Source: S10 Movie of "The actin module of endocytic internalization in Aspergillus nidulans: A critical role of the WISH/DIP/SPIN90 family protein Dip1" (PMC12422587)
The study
The authors tag F-actin reporters and endocytic proteins with fluorescent proteins, film them in living hyphae, and use mutants to test what individual proteins do in actin organisation and endocytosis.

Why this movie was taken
It is part of the description of actin structures other than the cortical endocytic patches. A hypha expressing Lifeact-GFP, an F-actin reporter, was filmed at 37°C; no mutation is mentioned for this movie. It is a 4D (x,y,z,t) series at 0.2 fps (one time point every 5 s), shown as a single panel, probably a projection of the z-planes (not stated). Grey levels are inverted, so darker means more Lifeact signal. The rounded hyphal tip is at the left. In general, the reporter labels small dot-like actin patches, which are dense in a collar just behind the tip, as well as linear actin cables. The printed label "actin worms" is the authors' name for some linear F-actin structures. Clock in min:sec, 00:00 to 03:15; no scale bar.

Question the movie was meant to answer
How do the linear F-actin structures in a hypha behave over a few minutes: do they change in shape, length or position, and if so how?

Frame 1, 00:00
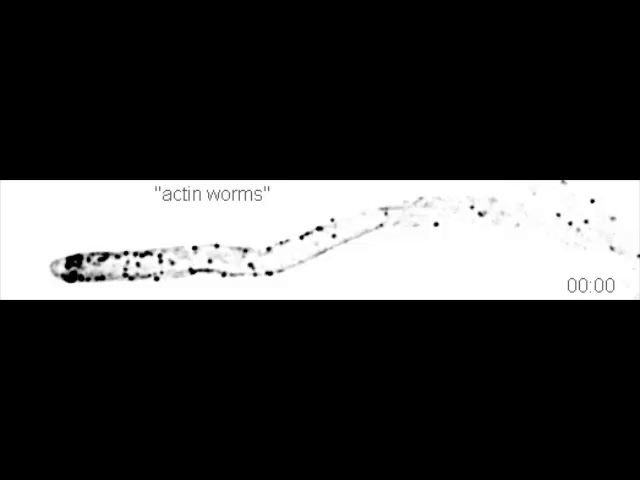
This tip cell of *Aspergillus nidulans* grows by polarised secretion: in this fungus, microtubules carry vesicles over long distances, and myosin-5 moving on actin cables focuses them at the apex (PMC3281053). Just behind the tip, endocytosis retrieves excess membrane and recycles proteins back to the growing end. The two processes use different actin architectures. Arp2/3-branched networks form short-lived cortical patches that drive vesicle internalisation, whereas formins build bundled linear cables. Tropomyosin marks cables that originate at the Spitzenkörper, but a companion movie of this study reports none in worms. Lifeact-GFP binds F-actin in patches and cables alike, so shape and lifetime have to tell them apart.

The hypha is in a polarised state. Patches crowd into a subapical collar so dense that they merge, while the apical dome carries only a faint rim of F-actin, leaving the site where exocytosis is expected largely free of patches. Further back, patches thin out along the flanks. Linear F-actin is already present: a long thin filament or bundle follows one side of the hypha beyond the bend, with shorter segments farther from the tip. These are the candidate "worms", although a row of adjacent patches can mimic a short cable. One frame cannot show whether they are stable tracks or whether they slide, bend, grow or disassemble; that is what the series will test.

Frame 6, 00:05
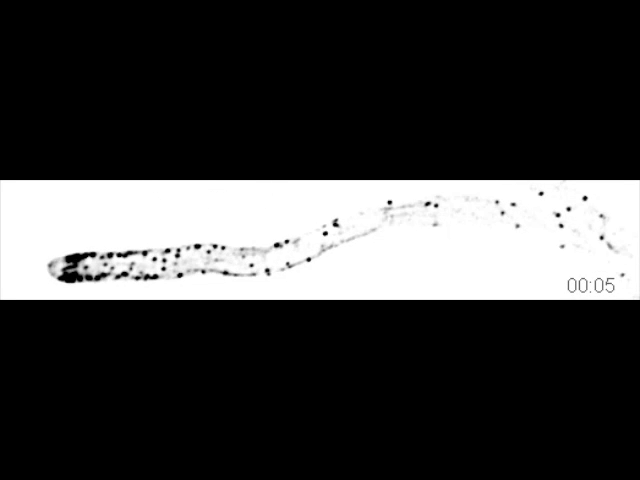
The cortical patch population reorganises within one 5-s step, while the linear F-actin largely persists, so the two architectures begin to separate by lifetime. Along both flanks the patch pattern is redrawn, and more puncta now line the side opposite the long cable. Endocytic patches assemble, move inward and disassemble in seconds to tens of seconds, so turnover plus movement probably accounts for this, though individual patches cannot be followed at this sampling. The subapical collar stays in place despite its changed outline, as expected if internalisation sites are continually replaced there.

The long cable beyond the bend keeps its course, with puncta now on or beside it. Nearer the tip, a thick dark stretch on the same flank has become a thin, nearly continuous line, so patches overlying a cable may have thickened it earlier. Farther back, a short filament now appears longer, with fainter strands alongside: elongation, sliding or a new bundle would all fit.

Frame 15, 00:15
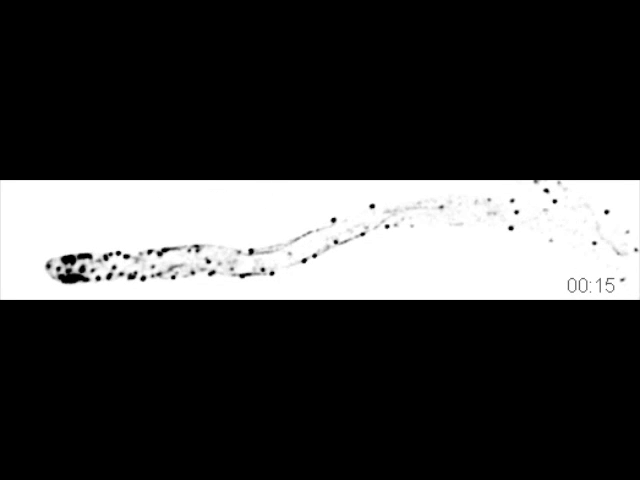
A second linear F-actin structure has become prominent on the flank opposite the long cable, so this network is rebuilt within seconds. At 00:10 that flank at the bend held mainly separate patches and a short streak; by 00:15 a nearly continuous cable spans about three hyphal widths, seemingly splitting into two strands at its tipward end. Appearing over such a length in 5 s, it probably reflects sliding or bundling of existing filaments, perhaps myosin-driven, as well as formin-driven polymerisation, but no moving end is resolved.

The older cable keeps its course, though its tipward stretch is now a short bar between puncta. The strand farther back broke up at 00:10 and is continuous again, weakening my earlier suggestion of elongation there. In the most distal region, a short thick filament is replaced by a longer, thinner curve, consistent with stretching out or sliding.

Patches keep turning over around the persistent collar; one punctum now sits at the apex, too brief so far to interpret.

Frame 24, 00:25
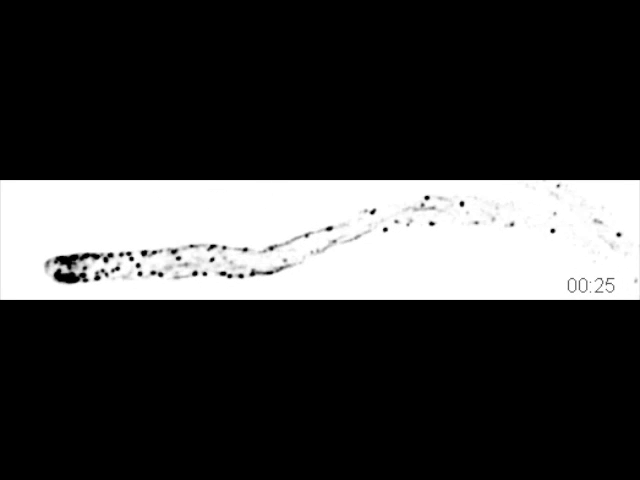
The linear F-actin persists but keeps changing shape, with the clearest change at the bend. The short bar at the tipward end of the older cable lengthens away from the tip: between 00:15 and 00:25 its distal end advances about one hyphal width around the bend, while its tipward end shifts less in the same direction. Sliding plus elongation would fit, though faint filaments bundling onto its distal end could look the same.

Farther along, this cable loses its puncta yet remains as a slightly frayed, discontinuous line, so it was not simply a row of patches. On the opposite flank, the fork closes into a single cable by 00:20, suggesting that its strands bundled or one was lost. A short filament inside the subapical cytoplasm kinks and then fades to haze, through disassembly or movement.

The apical punctum survives to 00:20 and is gone by 00:25, consistent with a transient patch; the collar remains.

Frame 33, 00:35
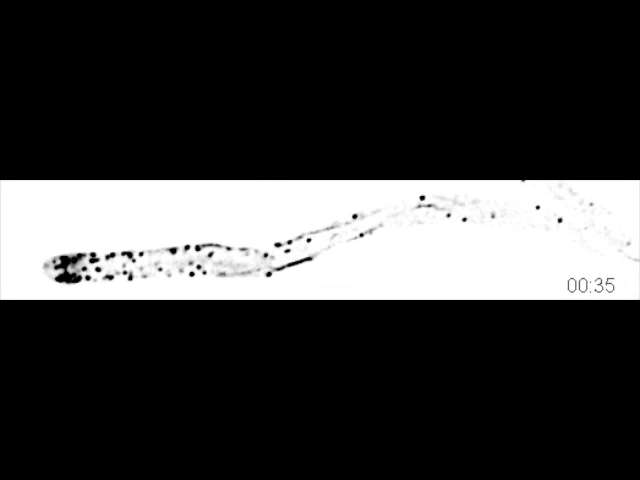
The bar at the bend behaves increasingly like a moving "worm": it condenses into a thick, straight bundle and shifts away from the tip. Both ends move in that direction by roughly three-quarters of a hyphal width over 10 s, more in the first 5 s than in the second, with little net gain in length. This favours translocation over the simple elongation I considered earlier. Sliding by myosin would explain it, as would carriage along microtubules, reported for detached cable pieces in this species (PMC4860496); treadmilling, with assembly at the leading end and loss behind, remains possible. The darkening suggests that filaments are being packed together by crosslinkers. By 00:35 faint strands extend tipward from its rear, so it may still be connected to a looser network.

The opposite cable persists, fainter and more continuous, with puncta gathered near its tipward end. Closer to the tip on that flank, a short curved filament sharpens. The distal strand breaks up at 00:30 and reappears as a wavy filament. Patches turn over throughout, while the collar holds its position. The faint apical outline has advanced about one-fifth of a hyphal width since 00:00, consistent with tip growth.

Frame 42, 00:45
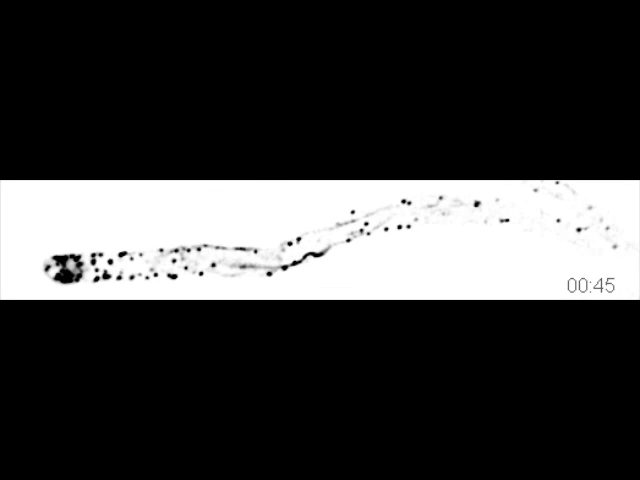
The worm at the bend first advances, then buckles, so it is probably under mechanical load. By 00:40 its leading end lies about a third of a hyphal width farther from the tip and the bundle is still straight. Its rear now meets a punctum, so whether the whole worm slid or also lengthened cannot be read from that end. By 00:45 it is sinuous, with a sharp kink in its leading half; its leading end has advanced less, and the punctum at its rear has hardly moved. Bending like this suggests compression: myosin drive or filament assembly behind probably pushes against a front that is slowed or anchored. A sideways pull by motors would also fit.

At the rear, the loose tipward strands become more distinct at 00:40, and one then dominates and runs into the worm, strengthening the case for a physical connection, perhaps through bundling.

The opposite flank's cable thins and fragments near the bend, while the filament closer to the tip extends toward the bend. The distal wavy filament shortens, then is lost among faint strands. Three neighbouring patches beyond the worm persist for at least 5 s as others turn over.

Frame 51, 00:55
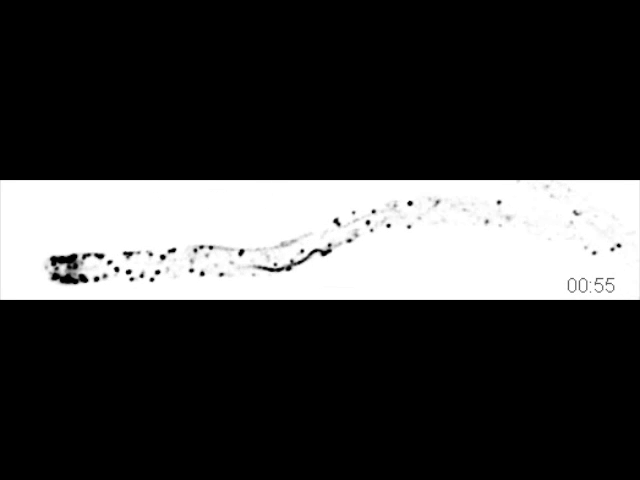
The worm at the bend absorbs its trailing strand and becomes one long bundle. At 00:50 that strand has condensed into a sharp line running into the worm, and by 00:55 they form a nearly uniform cable almost three hyphal widths long. This strengthens the case for bundling: the worm gains length largely from F-actin that was already behind it, although new polymerisation could contribute.

The leading end barely advances while the tipward end retreats by about half a hyphal width in the last 5 s. The bend relaxes into a broader wave but does not straighten, and the front forms a small hook. A rear pushed against a held front, as I proposed, would fit, but filament loss at the rear would also shorten that end.

On the opposite flank, the fragmented cable becomes continuous across the bend at 00:50, then fades, with both visible ends farther from the tip. Rapid joining or sliding is more likely than growth alone. The collar persists, with its patches now concentrated along both flanks.

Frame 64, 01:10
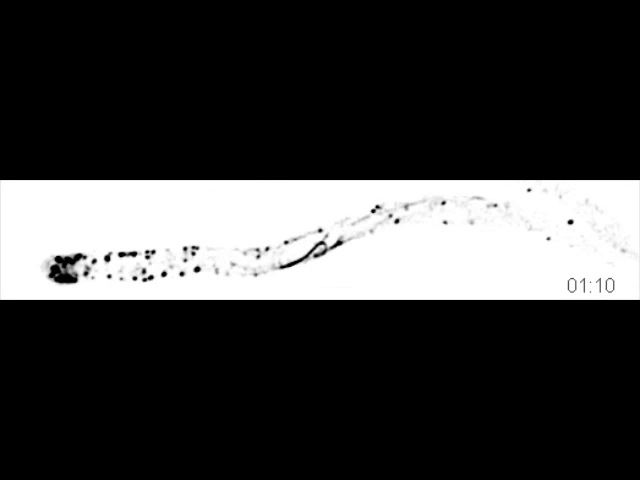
The worm at the bend folds into a loop because its rear keeps advancing while its front goes nowhere. The tipward end moves away from the tip by about three-quarters of a hyphal width in 15 s, fastest in the first step. Meanwhile the front hook curls back at 01:00 and closes into a loop by 01:05. The F-actin lost from the rear stretch reappears as curved length at the front, so translocation explains this better than the rear disassembly I allowed for earlier. In myosin gliding assays, pinned filaments curl similarly, so motor drive against an anchored or obstructed front is likely here.

By 01:10 the returning limb is fainter and a dark bar continues beyond the loop along the flank. The front may be escaping, or bundling with the faint strand already there at 01:05.

On the opposite flank, the cable nearer the tip fades while thin strands become clearer around and beyond the bend. Collar patches now also bridge the cell close behind the apex, probably reflecting replacement at the cortex above or below.

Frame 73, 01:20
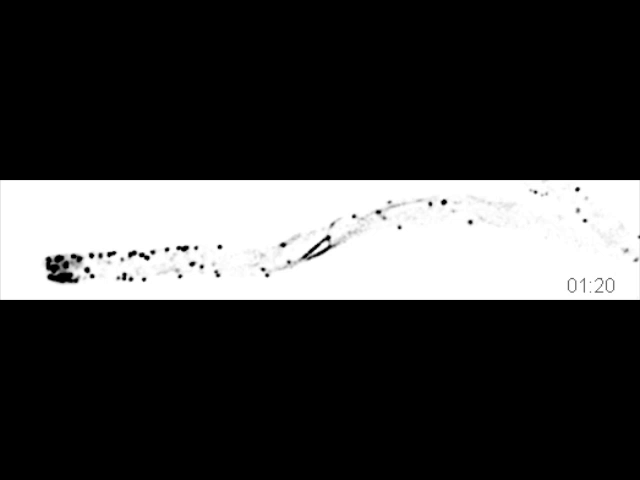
The worm at the bend goes from a loop to a tight hairpin while its tipward end keeps sliding away from the tip, about two-thirds of a hyphal width in 10 s. The turn itself barely moves. The bar beyond the loop first joins the returning limb into one straight line, then fades distally, while that limb extends tipward, so the front did not escape as I suggested at 01:10. By 01:20 two limbs of similar length lie almost parallel. Their summed length roughly matches the earlier bundle, so folding probably accounts for most of the rear's shortening, though some turnover could be hidden. Motor drive against a resisting turn would fit, with crosslinkers perhaps drawing the limbs together.

A thin strand runs from the turn toward the opposite flank, possibly a tether. On that flank, the cable beyond the bend becomes more continuous. A slanted pair of streaks among the subapical patches appears only at 01:15, too brief to identify as a cable or moving patches.

At the tip, the collar begins to spread forward: F-actin patches enter the apical dome at 01:15 and occupy more of it by 01:20, where earlier apical puncta came and went. Endocytic sites are probably encroaching on the zone where exocytosis is expected.

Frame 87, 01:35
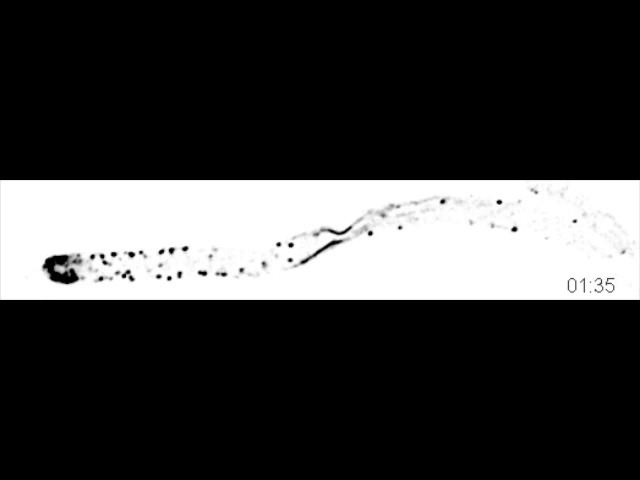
The hairpin comes apart, so the folded worm becomes two bundles with separate fates. By 01:25 only a faint link remains at the turn, and by 01:30 none is visible. Filament severing there is plausible, since strong bending promotes actin breakage in other systems, but crosslinkers may simply have released overlapping bundles.

One limb lines up with the thin strand I called a possible tether, crosses to the opposite flank, and moves its distal end away from the tip by about three-quarters of a hyphal width between 01:25 and 01:35. It then bends into a wave and appears to join that flank's faint cable. Capture and pulling, by myosin or crosslinking, would fit; so would transport along a microtubule, which carries the detached part of a split cable rearward in this species (PMC4860496). The other limb stays on its original flank; its faint distal extension shortens, while its tipward end reaches slightly closer to the tip.

At the apex, the patches that entered the dome stay there and join the collar clusters on the flanks, so that by 01:30 F-actin forms a continuous C around the front, probably through patch rearrangement.

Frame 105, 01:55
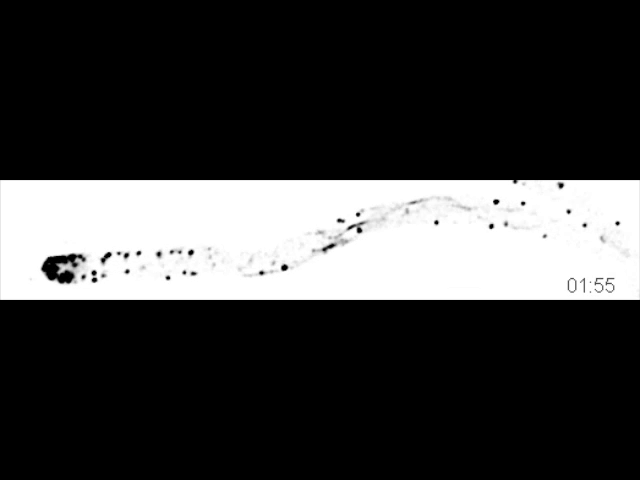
The worm's two bundles both lose F-actin at the bend, with fragmentation clearest in the one that crossed over. Its wave tightens into a V by 01:40. The V's tipward arm then fades, and by 01:50 its distal arm stands apart as a short straight bar that drifts slightly away from the tip. This is the second sharp bend to precede separation, so bending-promoted breakage gains support, though debundling is not excluded.

The other bundle reverses its earlier tipward reach: its tipward end retreats by about half a hyphal width by 01:45, then stalls while the bundle thins and dims by 01:55. Shortening without matching forward movement suggests disassembly or debundling rather than sliding alone. Meanwhile, a thin strand appears tipward of it on the same flank, and the faint cable beyond the bend becomes more continuous, so actin may be redistributing.

Several distal patches hold position for 10–20 s. The C around the apex persists, making a passing patch rearrangement less likely.

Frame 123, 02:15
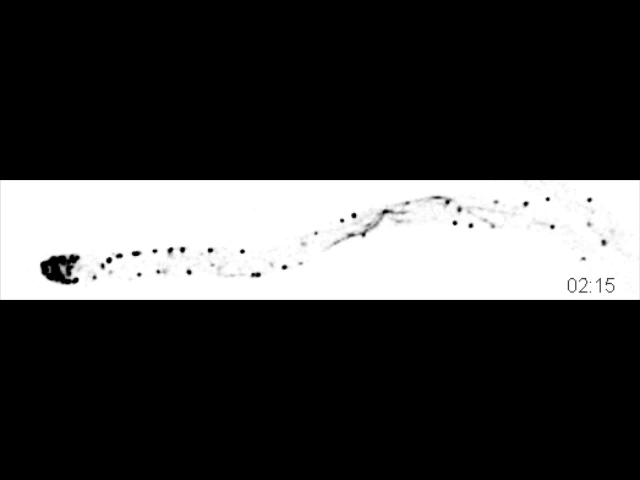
The network at the bend rebuilds itself after the worm's breakup: separate bundles move away from the tip and merge into one branched cable. Lengthwise, a thick bar lies nearly one hyphal width farther from the tip at 02:00 than at 01:55, with a short remnant behind it, then creeps distally until 02:10. A fast slide that slows would fit, but a new bundle condensing ahead of the old one could look the same in a single step.

The neighbouring strand lengthens, splits by 02:05, and leaves a hooked distal piece that hardly moves afterward. By 02:15 the bar has thinned into a wavy cable running into this hook, with strands splaying out beyond it. The stationary junction suggests an anchor or crosslinked node, with crosslinkers probably zipping the bundles together; some polymerisation could be hidden.

Beyond it, the flank cable strengthens, and oblique strands cross the cell. The C-shaped apical F-actin persists, while one patch site before the bend stays occupied for 20 s, dimming late.

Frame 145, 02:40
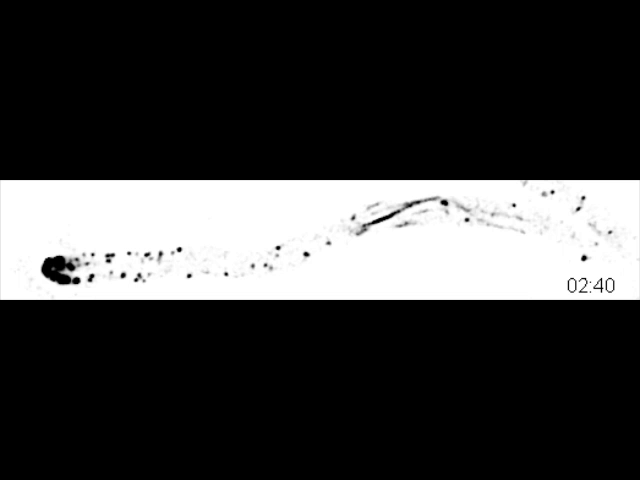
The actin network at the bend loosens and then re-bundles, so a new thick worm forms where the earlier one broke up. At 02:20 and 02:25 the wavy cable moves its tipward end away from the tip, then dims into diffuse strands. Its junction shifts distally and straightens into a smooth cable by 02:30, so it was not the lasting anchor I suggested at 02:15. By 02:35 the tipward half of this cable has become a thick, straight bundle, which mostly stays put through 02:40. Crosslinkers packing surrounding filaments would explain such rapid darkening in place, though formin-driven assembly could add F-actin.

Beyond the bend, a strand's distal end creeps about one hyphal width away from the tip between 02:20 and 02:40, through sliding or elongation. A large punctum beside the cable's crest persists throughout, long for one endocytic patch; it could be repeated patch formation or a more stable actin node.

Apical F-actin thickens into a compact cap, while smaller patches multiply behind the collar, suggesting local redistribution.

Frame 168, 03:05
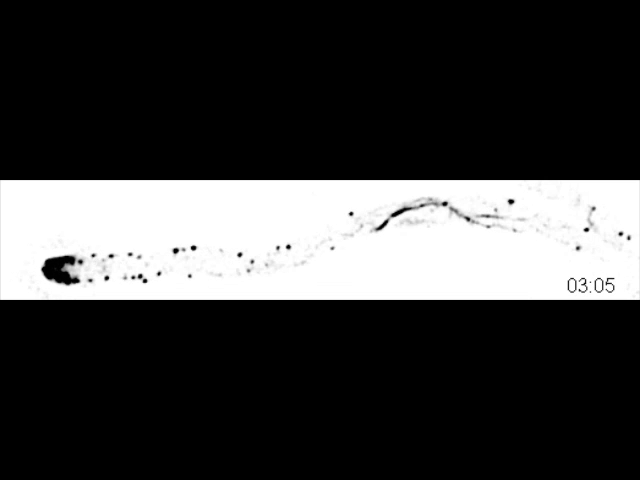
The re-bundled worm gathers in neighbouring F-actin, then kinks without lasting breakage. By 02:45 the parallel strands beside it at 02:40 have faded and its dark stretch extends to the crest of the bend, as expected if crosslinkers zip them in, although disassembly could also remove them. Its tipward end withdraws from the tip by a little over half a hyphal width by 03:05, in steps, so sliding probably continues alongside some loss at that end.

At 02:55 a sharp step divides the worm; the link nearly vanishes at 03:00, then returns as a thin neck. This weakens my bending-promoted breakage reading: a faint gap can be local thinning or splaying that recovers.

Beyond the crest, strands consolidate into a Y-shaped cable. Puncta stay near the crest and the fork for most of the interval, favouring stable nodes or repeated patch sites over single patches. Thin filaments briefly appear tipward of the bend around 02:50, while the apical F-actin cap persists.

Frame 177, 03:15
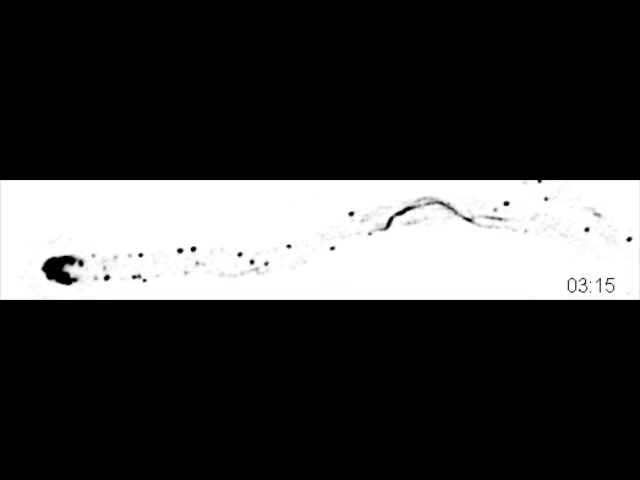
The worm at the bend regains continuity and merges lengthwise with the Y-shaped cable, even as its rear buckles again. By 03:10 its thin neck has filled in, and by 03:15 one F-actin bundle runs over the crest to the fork. Crosslinking of overlapping filaments probably repairs such gaps, further weakening my breakage reading. The dark rear shifts about a third of a hyphal width away from the tip, and its limb steepens into an S with a thin tail behind it, as expected if pushing or motor drive meets a held front.

The crest punctum fades at 03:10 and is gone by 03:15, yet the cable there becomes smoother, so that node was not needed to hold it together.

Several patches behind the collar dim while others hold position for 10 s; the apical cap persists. Over the series, worms slid, buckled, folded, split and re-bundled within seconds, so they behave as dynamic bundles rather than fixed tracks. Lifeact alone cannot identify the force or show how much polymerisation contributes.

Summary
Endocytic patches and linear F-actin formed two networks with different lifetimes in this tip cell. Most patches turned over within seconds to tens of seconds around a subapical collar, where membrane retrieval normally supports tip growth. Linear F-actin persisted for minutes but was constantly remodelled. It probably consists of crosslinked, formin-made bundles: companion movies of the study report that worms are absent without functional formin SepA and lack tropomyosin.

A worm condensed at the bend and moved away from the tip (00:25–00:40). It buckled at 00:45, took in a trailing strand by 00:55, then folded into a loop (01:05) and a hairpin (01:20). The hairpin separated by 01:30 and one limb crossed the cell. The remnants fragmented, then merged farther from the tip by 02:15. They loosened and re-bundled by 02:35, and formed one sinuous cable over the crest by 03:15. Motor drive against a resisting front, with crosslinking, would explain this. Meanwhile, collar F-actin entered the apical dome from 01:15, closed around it by 01:30 and became a compact cap. Patches behind the collar thinned early, to about half their initial area within a minute and less than a fifth by the end; bleaching may contribute.

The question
The linear structures changed in shape, length and position within single 5-s steps, and the movie shows this clearly. Sliding is best seen from 00:25 to 00:35, when both ends moved about three-quarters of a hyphal width with little change in length. Buckling is clear at 00:45, lengthening by incorporation of a strand at 00:50–00:55, looping and folding at 01:05–01:20, separation at 01:25–01:30, and re-bundling at 02:15, 02:35 and 03:15. Net movement at the bend was away from the tip, though one limb of the hairpin extended slightly tipward.

How they do this is answered only partly. Uniform Lifeact label cannot separate sliding from treadmilling, or breakage from unbundling, and high Lifeact levels can stabilise cables in this species (PMC4860496). Five-second sampling and probable projection hide intermediate steps, and one hypha cannot show how typical the behaviour is.

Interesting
1. F-actin closed over the apex after the tip appeared to slow: the faint outline advanced about one-fifth of a hyphal width by 00:30 and almost none after 01:05, just before patches entered the dome. In *Neurospora*, apical caps accompany slow elongation and collars fast elongation (PMC12387980); in a companion movie of a tip that keeps advancing, the dense collar stays mostly behind the apex. The collar may overtake a stalling apex, perhaps from imaging stress or a natural pause. Confidence is high for the redistribution, low to moderate for its link to growth. Test: image an apical membrane or secretory-vesicle marker with Lifeact, vary the light dose, and measure growth.

2. Worm movement was biased away from the tip here, as reported for another companion movie, but at 28°C worms are reported to move both ways, so the direction is not fixed. If barbed ends face the tip, anchored myosin could push filaments rearward; treadmilling or transport along microtubules, proposed for split cables in this species (PMC4860496), could also contribute. Confidence is high for the bias here, low for the mechanism. Test: photobleach marks on worms, film them with labelled microtubules and brief benomyl treatment, and use conditional myosin-5 or myosin-II mutants.

3. Gaps at sharp bends sometimes separated (01:30, 01:50) but also refilled (03:00–03:10), suggesting that crosslinking can restore bundles. Confidence is moderate. Test: faster imaging with tagged fimbrin, α-actinin and cofilin, plus crosslinker mutants.

